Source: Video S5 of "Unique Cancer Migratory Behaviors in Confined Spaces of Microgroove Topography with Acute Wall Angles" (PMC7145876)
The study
The authors cast PDMS substrates with microgrooves (100 µm wide, 40 µm high) whose walls meet the floor at angles from 60 to 120 degrees, coat them with fibronectin, and compare how normal and cancerous human mammary epithelial cell lines migrate along the walls and on flat surface.

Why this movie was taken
It is one of a set showing each cell line along vertical, obtuse or acute walls. This one shows normal, untreated MCF10A cells along an acute-angle wall (below 90 degrees; the exact angle is not stated for the movie). Single panel, greyscale transmitted light, 10× objective, no fluorescent marker. Imaging began about 24 h after seeding, one frame every 5 min; the printed clock (h:min) runs from 0:00 to 16:10. Scale bar 100 µm. Structures are not labelled; the long horizontal band is presumably the groove wall or edge, but this is not stated.

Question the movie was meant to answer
How does a normal mammary epithelial cell move along an acute-angle wall, in terms of speed, direction and shape?

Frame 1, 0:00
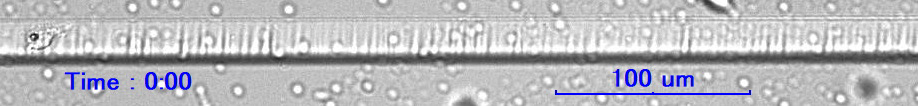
A normal mammary epithelial cell, MCF10A, sits against a fibronectin-coated PDMS wall that meets the groove floor at less than 90 degrees. From other work, such cells crawl by pushing out an actin-driven lamellipodium under Rac and Arp2/3 control, gripping fibronectin through integrins, and pulling the rear forward with myosin II. On open flat surface the front can reorient in many directions. A wall gives the cell a second adhesive face, and an acute corner makes it fold its body and actin cables into a narrow wedge. The experiment asks whether that confinement guides the cell along the wall, and how it alters speed, turning and shape.

At the start, the likely cell lies alone at one end of the band that is presumably the wall. It is compact, roughly 20 µm long, with a dark, refractile spot and a curved bright margin; a faint extension toward the empty stretch may be an early protrusion, but one frame cannot establish polarity or movement. The wall ahead, including the enlarged stretch, holds no clear cell, and its cross-striations are probably moulding texture. Dark bodies at the field's margins may be other cells out of focus. With no obvious neighbour touching it, cell-cell contact probably is not steering it yet.

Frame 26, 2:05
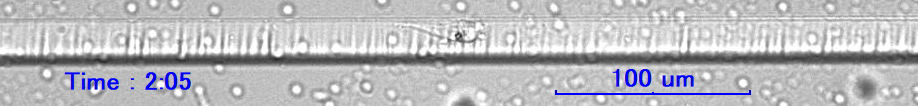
The cell has polarised along the wall and crawled steadily in one direction, and is now stalling because it has stretched between two ends and lost its front. The faint extension seen at the start was indeed its front: a tapered protrusion keeps leading toward the empty stretch while the compact body follows, covering about 220 µm without a real reversal. The cell runs at roughly 2 µm/min until about 1:25, slows to about 1.5 µm/min by 1:45, then gains only some 7 µm in the last 20 minutes.

Its shape explains the stall. Until 1:35 it stays about 30 µm long. It then draws out to about 60 µm at 1:45 and to roughly 100 µm at 2:00, with a thin tail and a thin front both lying along the thin edge of the band. By 2:05 the forward process is gone, the front is blunt, the tail persists and the body has slipped back some 7 µm. Adhesions holding the tail, and a front that lost its grip against that tension, would explain this; neither is visible.

Bright bodies, probably other cells at another height, come over the band and withdraw, but none touches this cell, so contact is unlikely to have stopped it.

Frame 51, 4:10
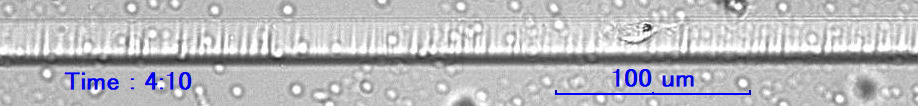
The cell frees its tail and surges on, is then stretched between two fronts, snaps back, and finally resumes its original course, so in this interval it keeps to the wall's axis without a locked direction. By 2:15 the tail has been drawn in, and by 2:25 the body has advanced about 33 µm, which fits rear adhesions having contributed to the stall.

At 2:45 the cell extends a thin process each way along the wall, spanning about 77 µm, and has gained little ground. Five minutes later the forward process has gone, the cell is under 30 µm long and its body lies about 19 µm back; by 3:00 it is nearly 30 µm back. A slip of almost 4 µm/min, coinciding with loss of one end, suggests that the front's adhesions gave way and stored actomyosin tension pulled the body toward the end still attached.

The cell stretches both ways again from 3:05 to 3:25, hardly moving, then is compact and forward by 3:35. It repeats this once more: about 66 µm long at 3:50, then 31 µm forward within ten minutes as the rear lets go. It ends near 97 µm ahead of its 2:05 position, without dividing. Two competing fronts, probably each with its own Rac activity and fibronectin grip, would explain the tug-of-war; which end releases sets the direction of each step.

Another elongated cell, probably at a different height, crosses the wall ahead and withdraws, with no visible contact.

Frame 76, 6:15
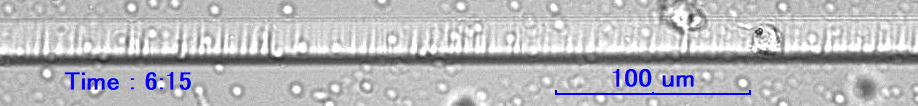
The cell makes a long run in its original direction, then reverses along the same axis by giving up one end, showing that its front can swap ends. Up to 5:35 a fine process mostly leads, and the cell covers about 110 µm at an average of 1.3 µm/min, in uneven steps: the largest, about 24 µm, comes between 5:25 and 5:30, when a drawn-out cell becomes compact.

A thin process then grows from the former rear by 5:45, and the body creeps back about 24 µm by 6:10 while the cell lengthens and slants across the band. Between 6:10 and 6:15 the old front lets go: the cell shortens from about 70 to under 30 µm and its body shifts some 33 µm behind the new front, more than 6 µm/min. So the new end forms first, and most of the reversal is one release. Rac-driven protrusion has probably shifted to the old rear, and myosin tension then pulled in the old front once its adhesions failed. Unlike the brief backtrack before, the new end leads after the release, so this is a full repolarisation.

Neighbours, probably on the ridge above because they are out of focus, overlap the cell in projection near 4:35–4:50 without stopping it. One later lies slantwise across the band until 5:55, and the cell turns toward it. Contact repulsion by these cells therefore seems unlikely, though the wall just beyond the field is unseen.

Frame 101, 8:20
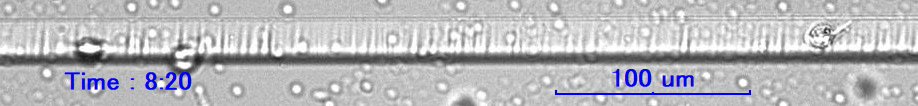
The cell is now shuttling along the wall, so its full repolarisation was short-lived. It goes back only about 10 µm more, then turns by 6:35. A process in the original direction grows until the cell spans about 46 µm at 6:55 and 70 µm at 7:05; the rear then lets go and the body jumps about 31 µm forward by 7:10, ending compact at 7:20, some 60 µm on. It reverses again, retreating about 53 µm by 8:00 at an average of 1.3 µm/min, extends both ends, then steps forward again, so two hours of crawling leave it only about 35 µm ahead.

Speed persists while direction does not, so motility seems intact and Rac-driven protrusion is probably switching ends. Both retreats began at nearly the same spot, hinting at an unseen obstacle beyond the field, though chance is possible. At the first turn, 6:25–6:30, the tip of the cell's backward process meets a rounded neighbour's outline in projection. The neighbour is out of focus and probably on the ridge, so real contact is doubtful, but repulsion cannot be excluded there.

Far behind, two rounded cells, perhaps recent daughters, come onto the band touching at 7:00 and part by 7:35. Both out of focus, they are probably on the ridge. They meet again by 8:00, line up end to end along the thick edge, and between 8:15 and 8:20 spring from about 26 to 50 µm apart in opposite directions. This resembles contact inhibition of locomotion, in which colliding cells collapse the touching fronts and repolarise away (PMC3773336); no division is seen.

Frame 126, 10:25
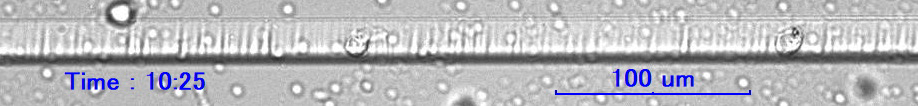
The cell leaves the thin edge, climbs toward the opposite thick edge of the band and comes back, so it is exploring the wall's height as well as its length. At 8:40 it spans about 52 µm with a long process pointing the original way. Within five minutes that process has gone, probably when myosin contraction overcame its grip, and by 9:00 the body is compact, some 20–25 µm back and at the thick edge. From 9:00 to 9:35 it straddles that edge with the dark-ringed, out-of-focus look of the cells above, part of it hanging beyond the edge by 9:25. The band is therefore probably the overhanging wall in projection, with its rim at the thick edge and its corner at the thin edge. In earlier groove work, non-cancerous epithelial lines did not climb upright 40 µm walls (PMC5484713); here a cell apparently reaches the rim but does not stay.

By 9:45 it is in focus again, with processes both ways along the thin edge, suggesting that the corner is its preferred grip. It then falls back about 34 µm by 10:05 and returns 22 µm, ending rounded and about 15 µm behind its start. Its retreats along the corner now begin some 30 µm short of the earlier turning spot, weakening my idea of an obstacle there.

A second cell, out of focus along the rim, advances about 65 µm by 9:20 at 1.1 µm/min, then comes into focus inside the band by 9:45, so it has probably come down over the rim. It stretches both ways and slips back before resuming, over 200 µm from the first cell, so contact explains neither cell's turns. The third cell also reverses but stays out of focus, probably on the ridge, and says little about the corner.

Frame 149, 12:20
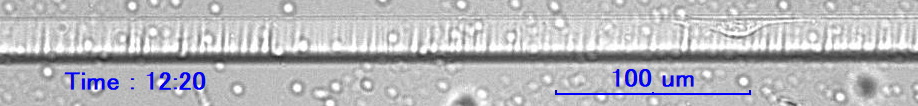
The first cell breaks out of wall guidance and crawls off the band, so the wall biases its migration without confining it. It makes one more shuttle, about 20 µm forward by 10:45 and 35 µm back by 11:20, when it is stretched to nearly 50 µm, slanting across the band with a thin process pointing backward along the thin edge and a broad, flat lamella spreading at the other end toward the open side. The thin process lets go first: by 11:25 the cell is compact, and by 11:30 it has turned crosswise with the lamella outside the band. At 11:35–11:40 two thin processes still hold the thin edge, giving a T shape; once they release, the whole body lies outside by 11:50, and the cell has almost left the field by 12:20. It stays in focus throughout, so it probably crawled out onto the groove floor and not up to the ridge. Rac-driven protrusion probably took hold sideways and won the pull against the corner adhesions.

The second cell meanwhile runs about 190 µm along the wall, averaging 1.7 µm/min without a sustained reversal. It too advances unevenly, stretching to over 80 µm at 11:50 and then becoming compact some 19 µm on by 11:55. At the end it barely advances while it stretches to nearly 80 µm, its thin processes following the thin edge. The same wall therefore supports sustained runs and escape. About 50 µm still separates the cells' visible processes at 11:40, after the first has already turned crosswise, so contact probably did not drive the departure.

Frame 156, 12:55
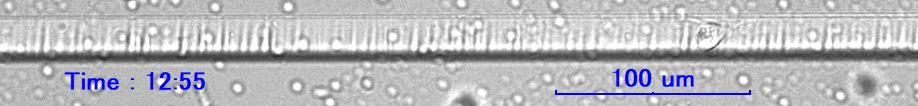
The second cell's run ends in a reversal and then a reversal back, so it now shuttles as the first cell did. At 12:20 it is stretched to nearly 80 µm; within five minutes its forward process is gone and the body lies some 22 µm back, compact, with a process pointing backward. That is over 4 µm/min, faster than its average run, so the front's adhesions probably let go and stored actomyosin tension recoiled the cell toward its still-anchored rear.

The body slips back another 11 µm by 12:30, then slows as the old rear extends. By 12:40 the cell spans almost 60 µm, with a thin process behind and a faint, flat lamella ahead, so two ends compete again. This time the rearward end fails: by 12:45 its process is gone and the body has jumped about 14 µm forward, a ball about 15 µm wide with a rough edge, probably membrane crumpled by contraction. It then creeps forward at about 1 µm/min, with fine processes both ways, ending 14 µm behind its start without dividing. No neighbour visibly touches it, so the reversals are probably intrinsic.

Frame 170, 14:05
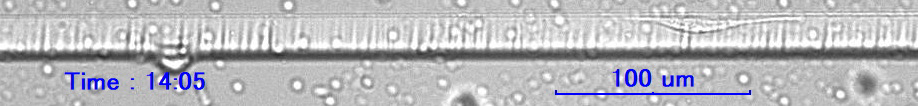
The second cell keeps shuttling, but ends with two long opposing fronts rather than a collapsed ball. Behind a forward process it gains about 13 µm and lengthens to roughly 65 µm by 13:15. The front then fails: the body is dragged back about 25 µm in the next ten minutes, fastest (about 3 µm/min) from 13:20 to 13:25, when the cell rounds to about 15 µm. The front probably lost its grip and actomyosin pulled the body in.

By 13:40 the cell extends both ways along the band's thin edge, and by 13:50 it spans about 90 µm. Its rear arm then shortens sharply and the body moves forward, but the rear extends again, and by 14:05 the cell is about 93 µm long, its longest yet, with its body only about 6 µm behind where it was at 12:55. Shared guidance by one edge probably stretches it, while balanced traction limits travel.

A newcomer nearly 300 µm behind reaches crosswise over the band from 13:20 to 13:40, then stretches along the opposite, thick edge by 13:50 and advances at about 1.3 µm/min. It is probably on the ridge above, given its defocused brightness, so it may be following the ridge's rim rather than the acute corner.

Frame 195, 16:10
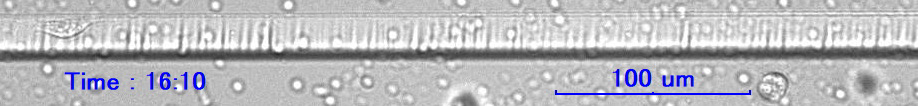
The second cell breaks the tug-of-war, runs on, then leaves the wall as the first did, so escape recurs. By 14:15 both long arms are withdrawn, and by 14:25 the body has moved 19 µm forward. It stretches again to about 84 µm at 14:45, then the rear lets go and the body jumps some 30 µm forward within five minutes, so releasing a stretched end can drive advance as well as retreat. It peaks at 15:00, loses its forward process by 15:15 and slips back nearly 30 µm by 15:25, while a thin, flat lamella spreads off the band. It slants across the band at 15:30 and its body is outside by 15:35. There it stays in focus, probably on the groove floor, and at 15:45–15:55 stretches to about 40 µm with a process reaching back over the wall. That hold is gone by 16:00, and it ends as a 15 µm ball farther out. Release from the edge probably let it contract, though pre-mitotic rounding is possible.

The newcomer reverses at the thick edge, then comes into focus inside the band by 14:45. It probably descended over the rim, since the surroundings stay unchanged. It extends processes along the thin edge, spanning about 57 µm at 15:05, then jumps back about 16 µm by 15:10 and retreats some 70 µm in all by 15:55. It turns forward again and ends elongated to about 40 µm beside that edge. This supports the thin edge as the acute corner, which stretches cells along it without fixing direction or holding them.

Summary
MCF10A cells probably crawl here by Rac-driven protrusion, integrin grip on fibronectin and myosin-driven retraction, all inferred since no molecule is labelled. The wall supplies an axis, while each cell's own polarity sets direction. The first cell glided about 220 µm by 2:05, then moved by stretching between two ends and releasing one: it snapped back at 2:50, ran on until 5:35, reversed with a 33 µm release at 6:10–6:15, and shuttled. At 9:00–9:35 it climbed to the thick edge, probably the rim of the overhanging wall, and returned. It turned crosswise at 11:30 and was off the band by 11:50. A second cell, which probably came over the rim by 9:45, ran about 190 µm between 10:25 and 12:20, recoiled, stretched to about 93 µm at 14:05, and left the band by 15:35. A newcomer also came from the rim by 14:45, reversed, and ended elongated beside the thin edge. Two cells, probably on the ridge, met and sprang apart at 8:15–8:20. No contact visibly drove a turn at the corner, though projected overlap at 6:25–6:30 leaves one turn open. No division was seen.

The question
The movie answers partly. Normal cells move along this wall at about 1–2 µm/min on average during runs, punctuated by five-minute jumps of up to about 30 µm, forward or back. Direction is mostly along the wall but reversible: long runs (0:00–5:35 with one setback, 10:25–12:20) give way to shuttling (5:45–11:20, 12:20–15:25), then escape, probably onto the groove floor (11:50, 15:35). Shape cycles between spindles of 60–100 µm hugging the thin edge (2:00, 14:05) and compact bodies of 15–20 µm (3:35, 13:25). Only two cells were followed at length and the angle is unstated. This movie has no comparison of its own. In the companion movie of a vertical wall, two MCF10A cells glide one way at about 1.0–1.2 µm/min without reversing while in view. Earlier groove work likewise found non-cancerous cells persistent along upright walls (PMC5484713). The frequent reversals here may thus reflect the acute corner, but so few cells cannot show it.

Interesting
First, the cells used the wall's height as well as its length: one climbed to the rim and came back, two probably descended over it. In earlier work non-cancerous lines did not climb upright 40 µm walls (PMC5484713), so an overhang may be easier to cross, or coming down easier than going up. I am fairly sure of the excursion, less of the geometry. Confocal stacks of labelled cells and wall would test it.

Second, cells following the corner repeatedly stretch with a process at each end while barely moving, then lose one end and jump toward the other (2:50, 6:15, 7:10, 12:25, 14:50). Which end fails seems to set direction. I am confident of the association, less of the cause. A Rac biosensor with traction forces, then locally activating Rac at one end, would test whether breaking symmetry restores gliding.

Third, these jumps exceed average crawling speed several-fold (about 4–6 µm/min), suggesting adhesion failure and elastic recoil. I am fairly sure of the jumps, unsure of the mechanism. Faster imaging of paxillin and actin, laser cutting of one process and mild blebbistatin would separate recoil from active crawling.

